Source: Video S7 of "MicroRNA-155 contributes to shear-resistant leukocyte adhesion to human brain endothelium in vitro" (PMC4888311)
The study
The authors raise or lower the microRNA miR-155 in a human brain endothelial cell line (hCMEC/D3), with or without inflammatory cytokines, pass human T cells (Jurkat) or monocytes (THP-1) over the monolayer under flow, and count the firmly adhered cells.

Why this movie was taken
It is the Jurkat condition in which the endothelium was transfected with anti-miR-155, an inhibitor of miR-155, and received no cytokines; a scrambled anti-miR movie is its control. Jurkat cells are labelled with the green dye CMFDA; the endothelial cells are not labelled. Single panel, FITC channel, 10x objective, field 640 × 480 µm. Flow is 0.5 dyn/cm² for 5 min, then 1.5 dyn/cm² for 30 s to challenge cells that are not firmly attached. Recording time 5.5 min, stated rate 40 images per min; no clock or scale bar is visible in the supplied frames. The small green arrowheads are drawn on the image and are not cells; the caption does not explain them.

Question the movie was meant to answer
How do Jurkat cells behave on this endothelium under low and then higher flow, and how many, if any, stay firmly attached?

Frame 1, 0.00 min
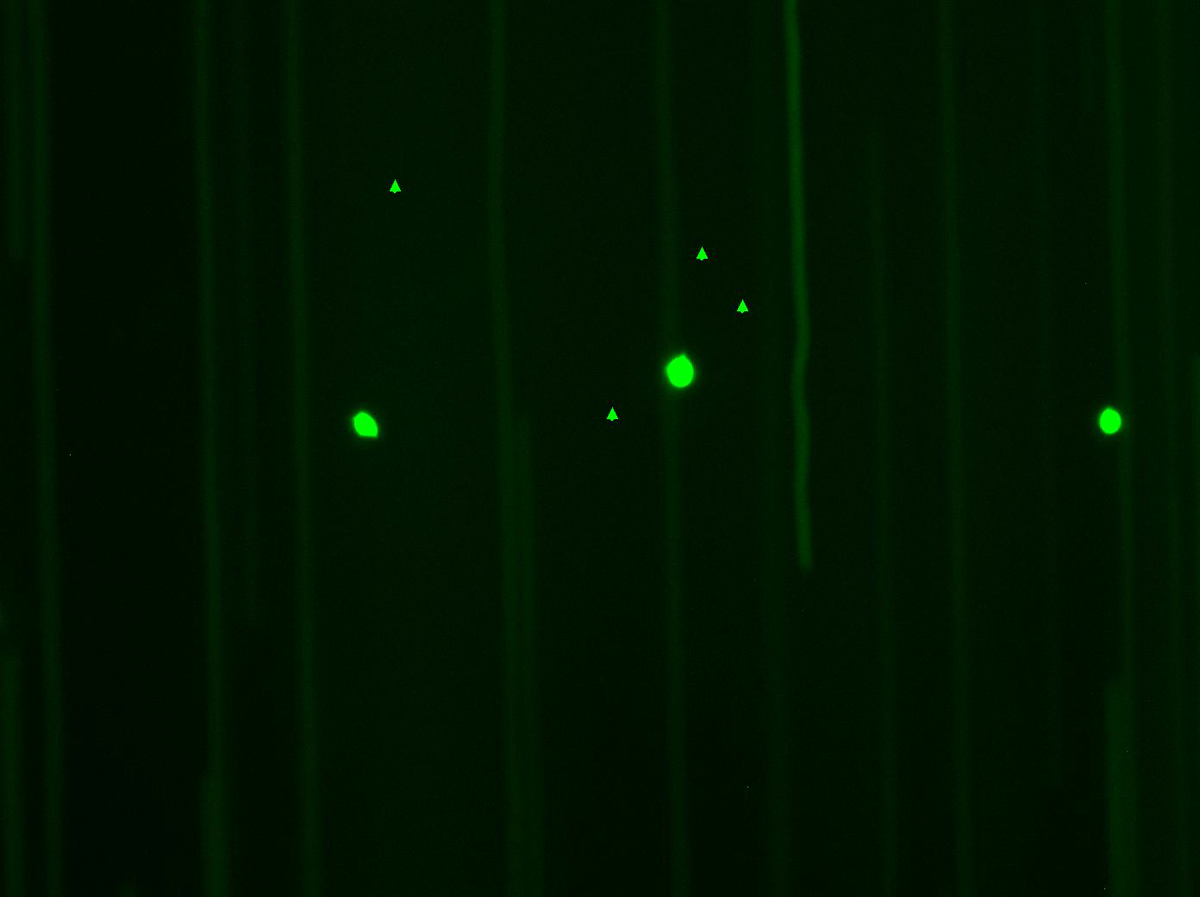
Jurkat T cells are being carried over a human brain endothelial monolayer, and a few are already being held against the stream. The endothelium is unlabelled and invisible here, so its state can be read only through the CMFDA-filled T cells.

In brain vessels generally, a passing T cell is slowed by brief bonds. It then arrests when its integrins LFA-1 and VLA-4 grip endothelial ICAM-1 and VCAM-1 strongly enough to resist drag. Inflammatory cytokines raise those ligands, and other work links endothelial miR-155 to greater leukocyte adhesion. This monolayer has miR-155 inhibited and no cytokines, so the movie probes how much capture remains at a low baseline, first at 0.5 dyn/cm², then under threefold higher shear.

Most T cells in view are in transit, each smeared along the flow axis as it travels during the exposure. One leaves a brighter, narrower, slightly wavering track ending within the field; it is probably slower and nearer the endothelium, though the track does not prove contact. Three cells remain compact, so they barely moved during this exposure. One is slightly angular, but a single frame cannot show spreading. Whether these three are firmly adherent or only pausing depends on whether they hold their places, especially during the shear challenge.

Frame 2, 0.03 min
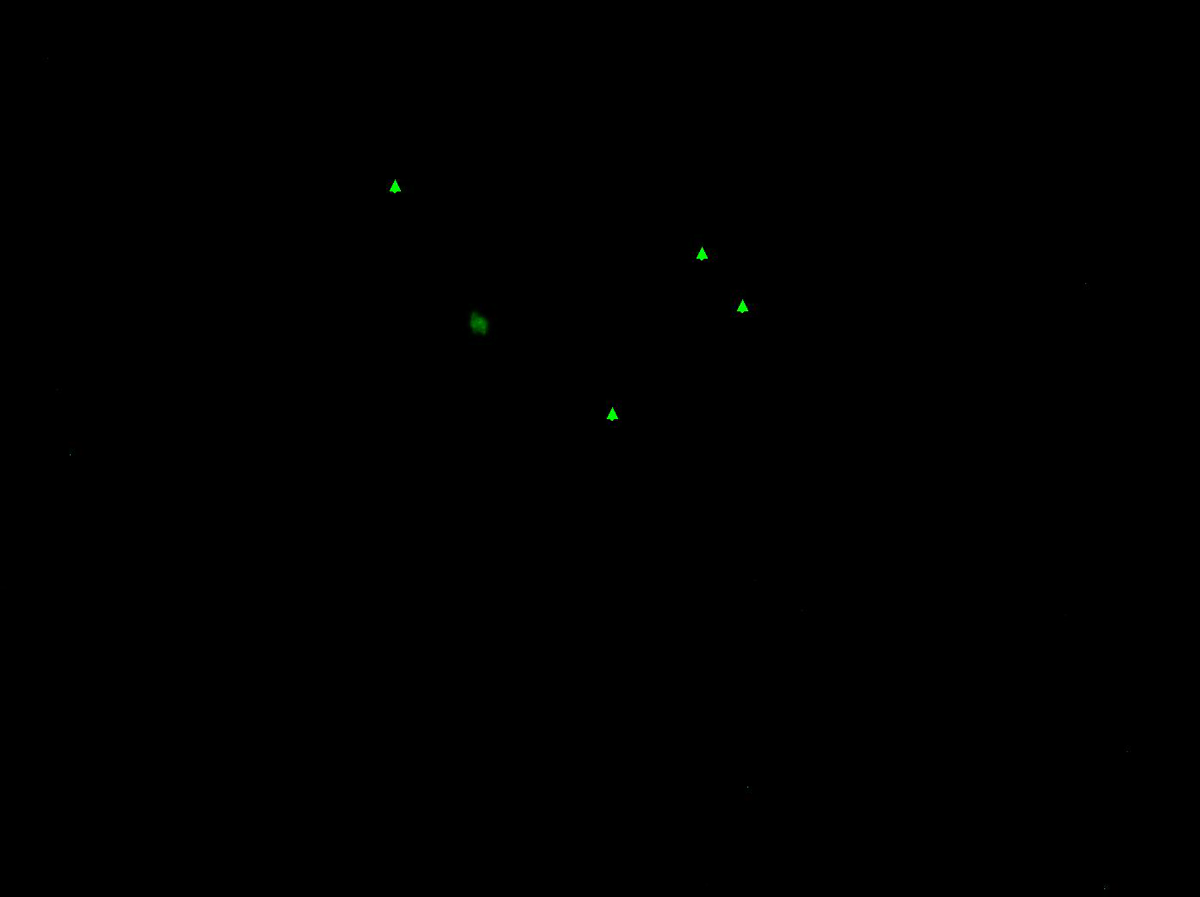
The endothelium now shows one compact T cell, and none of the three cells that seemed arrested a moment ago is still in place. This weakens my earlier statement that they were being held against the stream. The remaining cell sits about 60 µm across the flow axis from the nearest earlier position. Laminar flow would not push a cell sideways that far in about two seconds, so it is probably a different cell.

The three cells, every passing streak and the diffuse CMFDA glow have all gone at once. The camera's fixed bright pixels keep almost the same brightness in both images, which speaks against a changed exposure; the field has really emptied of dyed cells. Three releases and a cleared stream within one image interval are hard to credit, so the first image probably belongs to an earlier moment, before a break in the recording. The disappearance is therefore not evidence of detachment from this endothelium.

Hardly any dyed cells are now being delivered, so adhesiveness cannot be tested yet. The remaining cell's irregular outline does not show spreading. It is the one to follow for firm adhesion.

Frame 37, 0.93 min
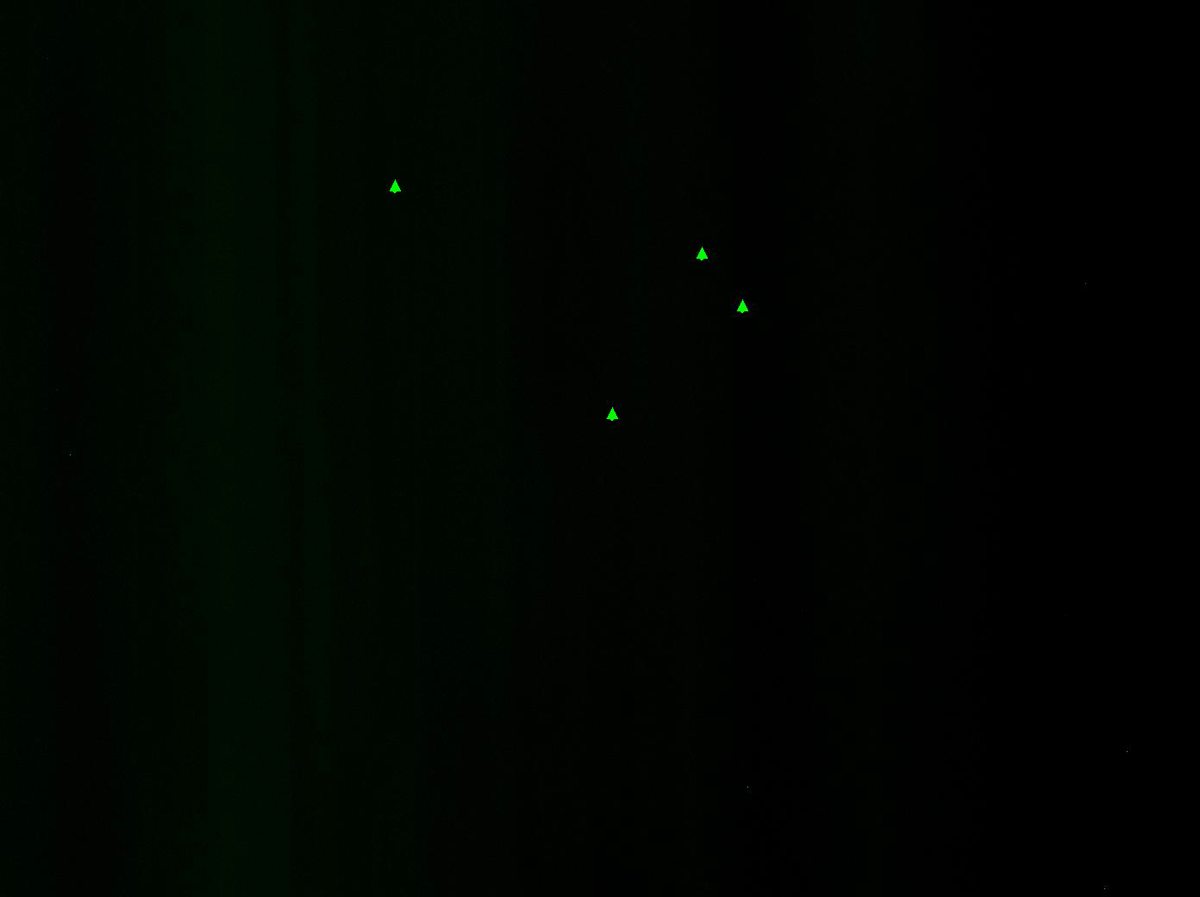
The endothelium loses its one compact T cell, and only then does the main stream of cells begin to arrive. The cell held its place to within about half a micrometre at 0.03 and 0.05 min. At 0.08 min it smeared downstream, and by 0.10 min it ran as a streak about 100 µm long on the same path. So it let go within seconds, a short-lived attachment, and my suggestion to follow it for firm adhesion no longer applies.

For most of the following 45 s the surface was almost unvisited. Two single cells crossed as long, sharp streaks near 0.28 and 0.44 min without stopping; their brightness shows that passing cells would have been recorded, so the dark field meant few cells, not weak imaging.

From about 0.88 min a faint CMFDA glow appeared along one flank and spread. It now forms parallel bands along the flow, as fast, out-of-focus cells would leave during an exposure. This is probably the front of the injected suspension, carried first by the fast fluid away from the walls. None of the bands ends in a compact body. With so few cells delivered, the lack of arrest says nothing yet about this miR-155-inhibited endothelium.

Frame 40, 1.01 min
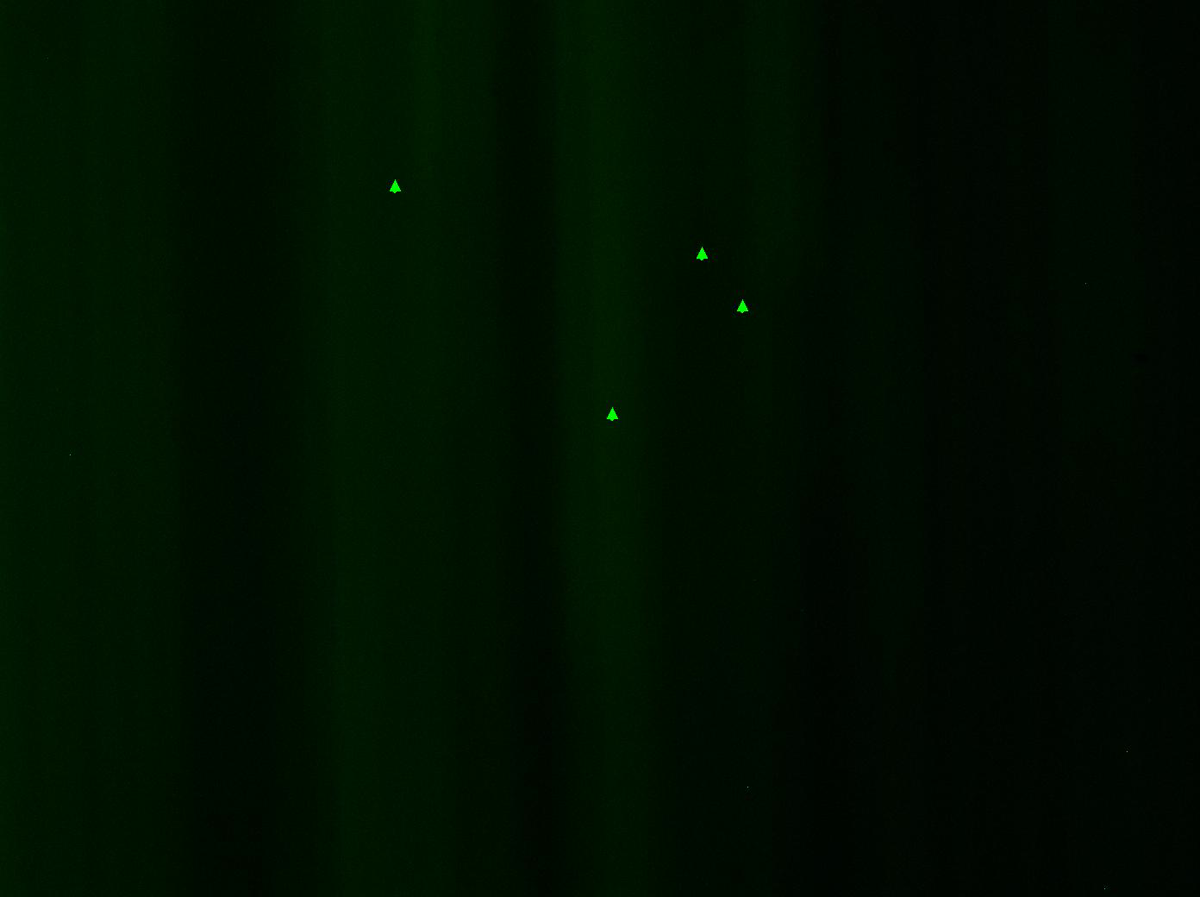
A denser stream of T cells is probably now passing above the endothelium, and none has visibly stopped on it. The CMFDA bands re-form at different positions across the flow in each successive image, about 1.5 s apart, which is too changeable for fixed uneven lighting and strengthens the reading that they are blurred tracks of moving cells. At 0.5 dyn/cm², a free cell tens of micrometres above the monolayer should cross this field in well under a second, so each image would catch a new set of cells.

The signal rises more than threefold over these few seconds, most strongly at the end. The camera's fixed bright pixels do not brighten with it, so the rise reflects more cells arriving, not a longer exposure. The broad, diffuse bands suggest that most cells travel too high to touch the endothelium.

The absence of arrest therefore says little about ligands on this monolayer: few T cells may yet have come close enough to test the surface.

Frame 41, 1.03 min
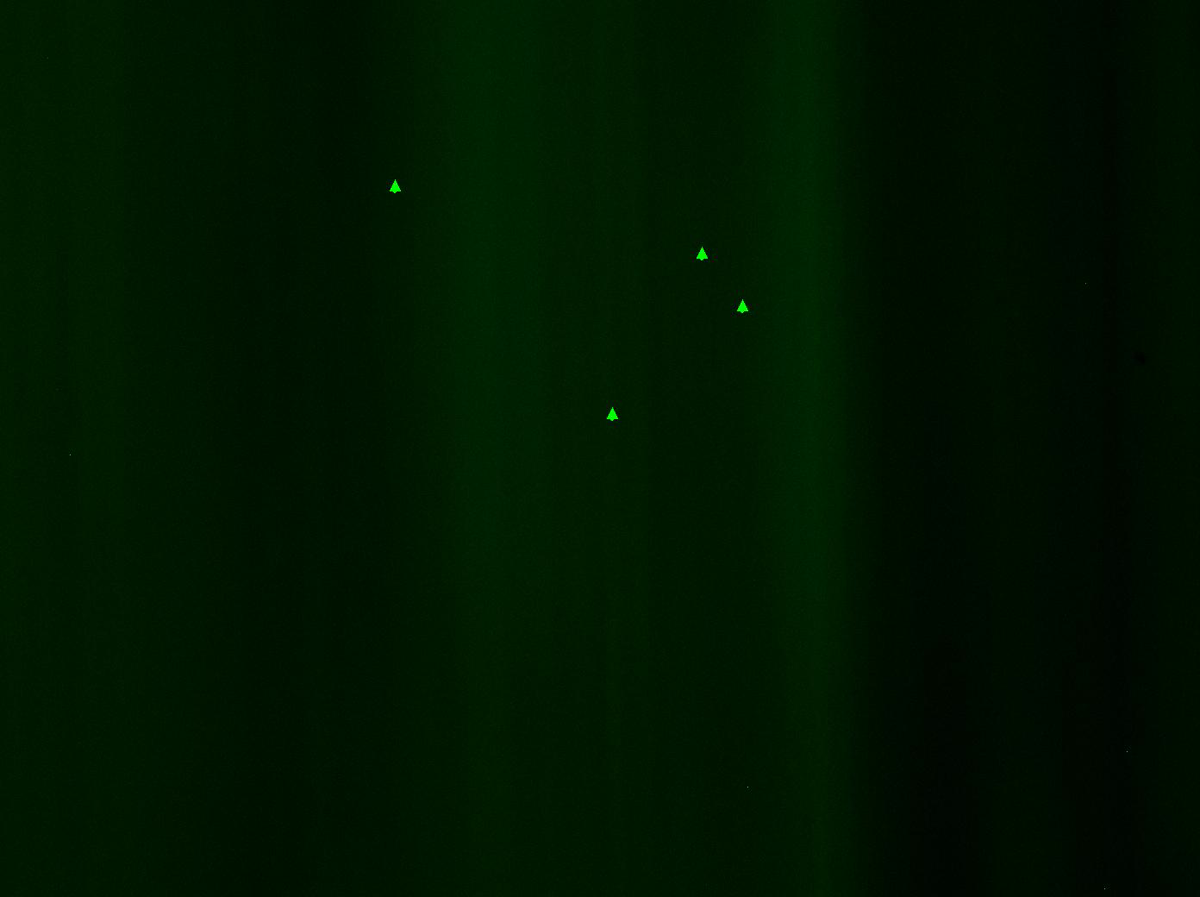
T cells probably continue to stream over the endothelium, and none has visibly arrested. In about 1.5 s the brightest CMFDA bands have again re-formed at different positions across the flow, as expected if a new set of cells is caught in each exposure. Two of them fade partway along the field, which suggests cells that entered or left while the image was being taken. They do not end in a compact body, so these are not captures.

The further modest brightening fits more cells in transit, but one frame's rise could also be chance variation or exposure. The main bands are several times wider than a Jurkat cell, so they probably come from cells well above the focused monolayer or from overlapping paths. Such cells cannot reach endothelial ligands, so their passage says little about adhesiveness. One side of the stream remains dimmer in both frames, perhaps because fewer cells travel there, though uneven illumination is possible. No compact cell sits at any arrowhead, so those marks cannot be counted as adhesion.

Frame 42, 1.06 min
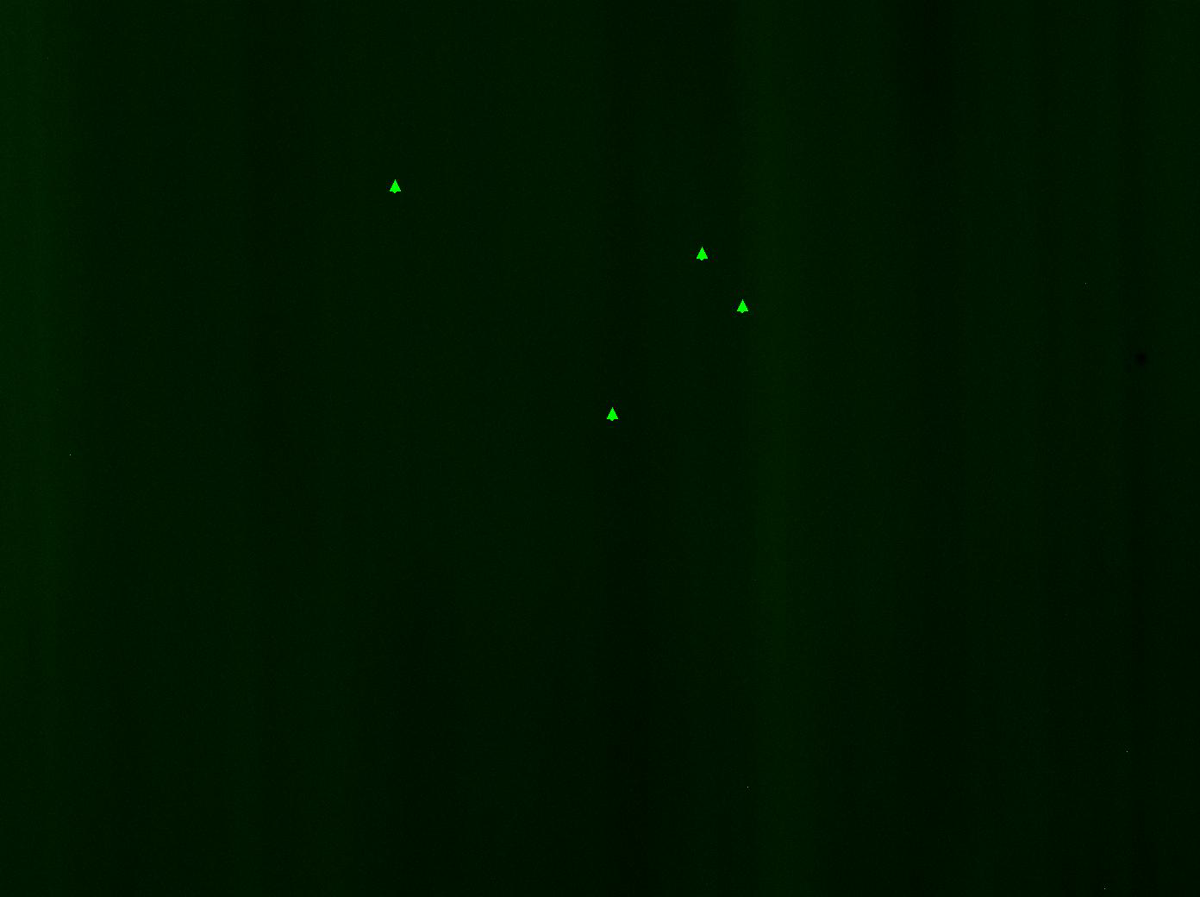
T cells probably still stream above the endothelium, now spread more evenly across its width, and none has visibly arrested. The two strong CMFDA bands of 1.5 s ago are gone, replaced by a flatter glow with weaker, narrower bands on other paths. The flank that had been dimmer is now about as bright as much of the field, so its dimness was mostly a temporary shortage of passing cells, not fixed uneven illumination. The signal averaged over the whole field has not fallen: it matches the previous image. So about as many cells are in transit, differently distributed, and the recent gain in supply has been kept.

No compact cell is left behind where the bright bands ran, as expected if those cells passed without being caught. In flow chambers generally, lymphocytes must settle through the fluid, at a few micrometres per second, before they can bind. Probably few have reached the surface here, so the absence of capture still says little about the miR-155-inhibited endothelium.

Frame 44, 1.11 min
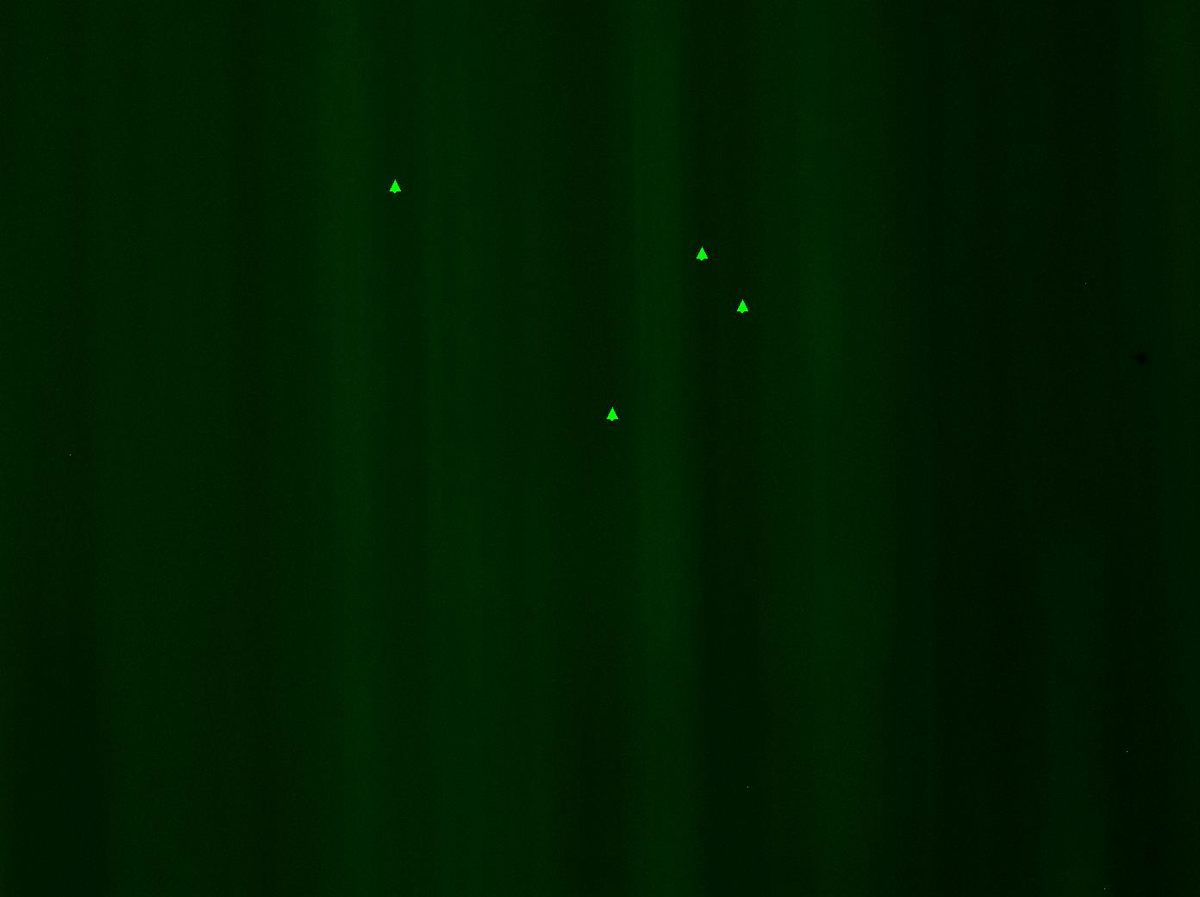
T cells probably keep streaming over the endothelium, with more of them caught in this exposure and still none visibly arrested. Over about 3 s the CMFDA bands change paths with each exposure, and several strong ones now run almost the full field where the signal was weak before. The field as a whole brightens by about a third, and it has not fallen back at any point in the last several images. Cells therefore seem to be arriving in steadily growing numbers, as expected while the injected suspension replaces cell-free medium; the shifting bands show which paths a few cells happen to take in each exposure.

One flank is dim again, as it was at 1.01 and 1.03 min, so I was too quick to call its dimness mostly a temporary shortage: that side may regularly carry fewer cells, or illumination there may be weaker.

The bands remain broad and diffuse, and no compact cell appears between or beneath them. Most cells are therefore probably still too high to reach endothelial ligands, and the lack of capture still does not measure this monolayer's adhesiveness.

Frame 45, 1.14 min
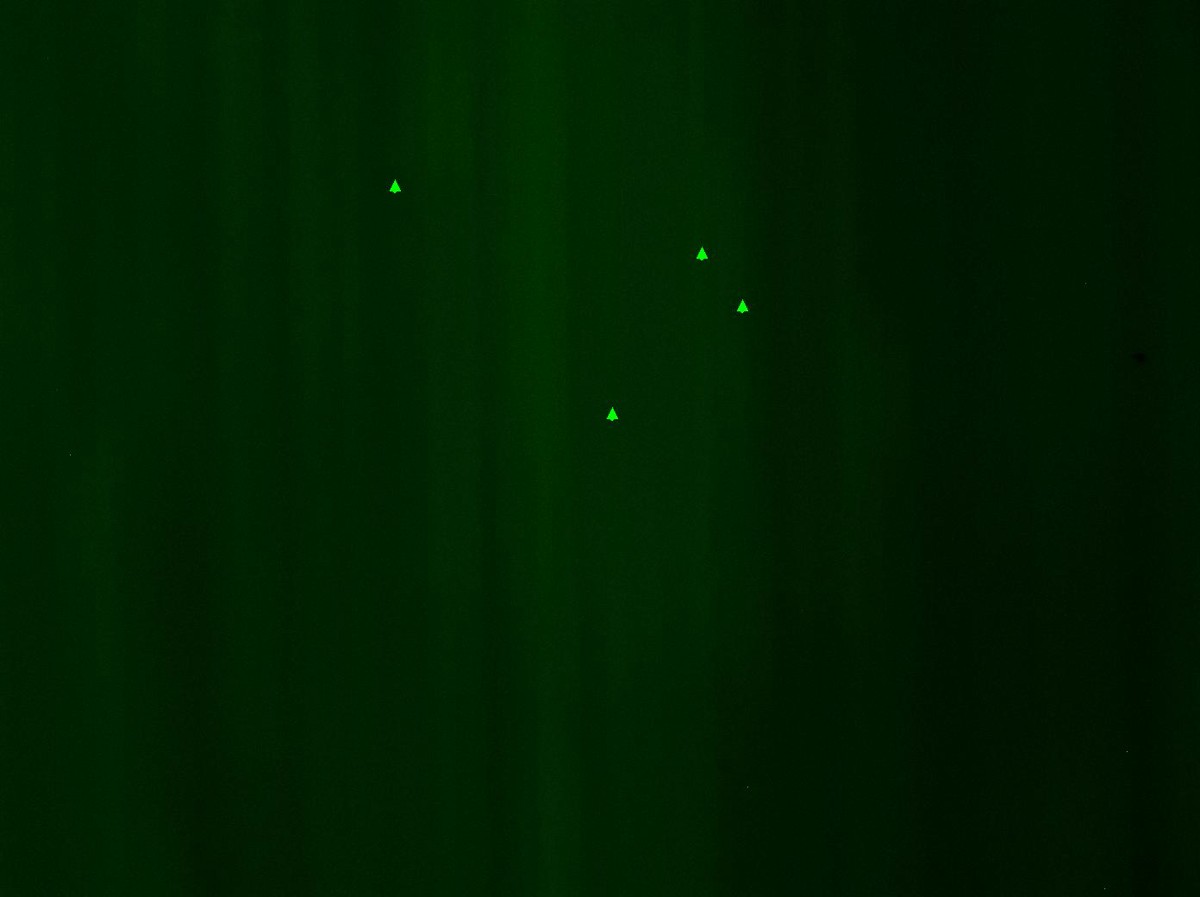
T cells probably keep streaming above the endothelium in new positions, and none has visibly been caught. In about 2 s the CMFDA bands have changed paths again: the strongest now runs where the signal was weaker before, and the gaps between the previous strong paths have filled into a broad, diffuse glow. That glow spans roughly 200 µm, well over ten cell diameters, so it probably combines several out-of-focus cells rather than one slow cell near the surface. Some bands fade partway along the field, again without a compact body at the end.

The overall signal edges up again, continuing its rise of the past several seconds, so turnover of passing cells is accompanied by a still growing supply. The same flank is dim once more, which favours a lasting shortage of cells there or weaker illumination over a chance gap.

A firmly bound cell would stay compact in one place through successive exposures, and none does, including at the arrowheads. Captures hidden beneath the glow cannot be wholly excluded.

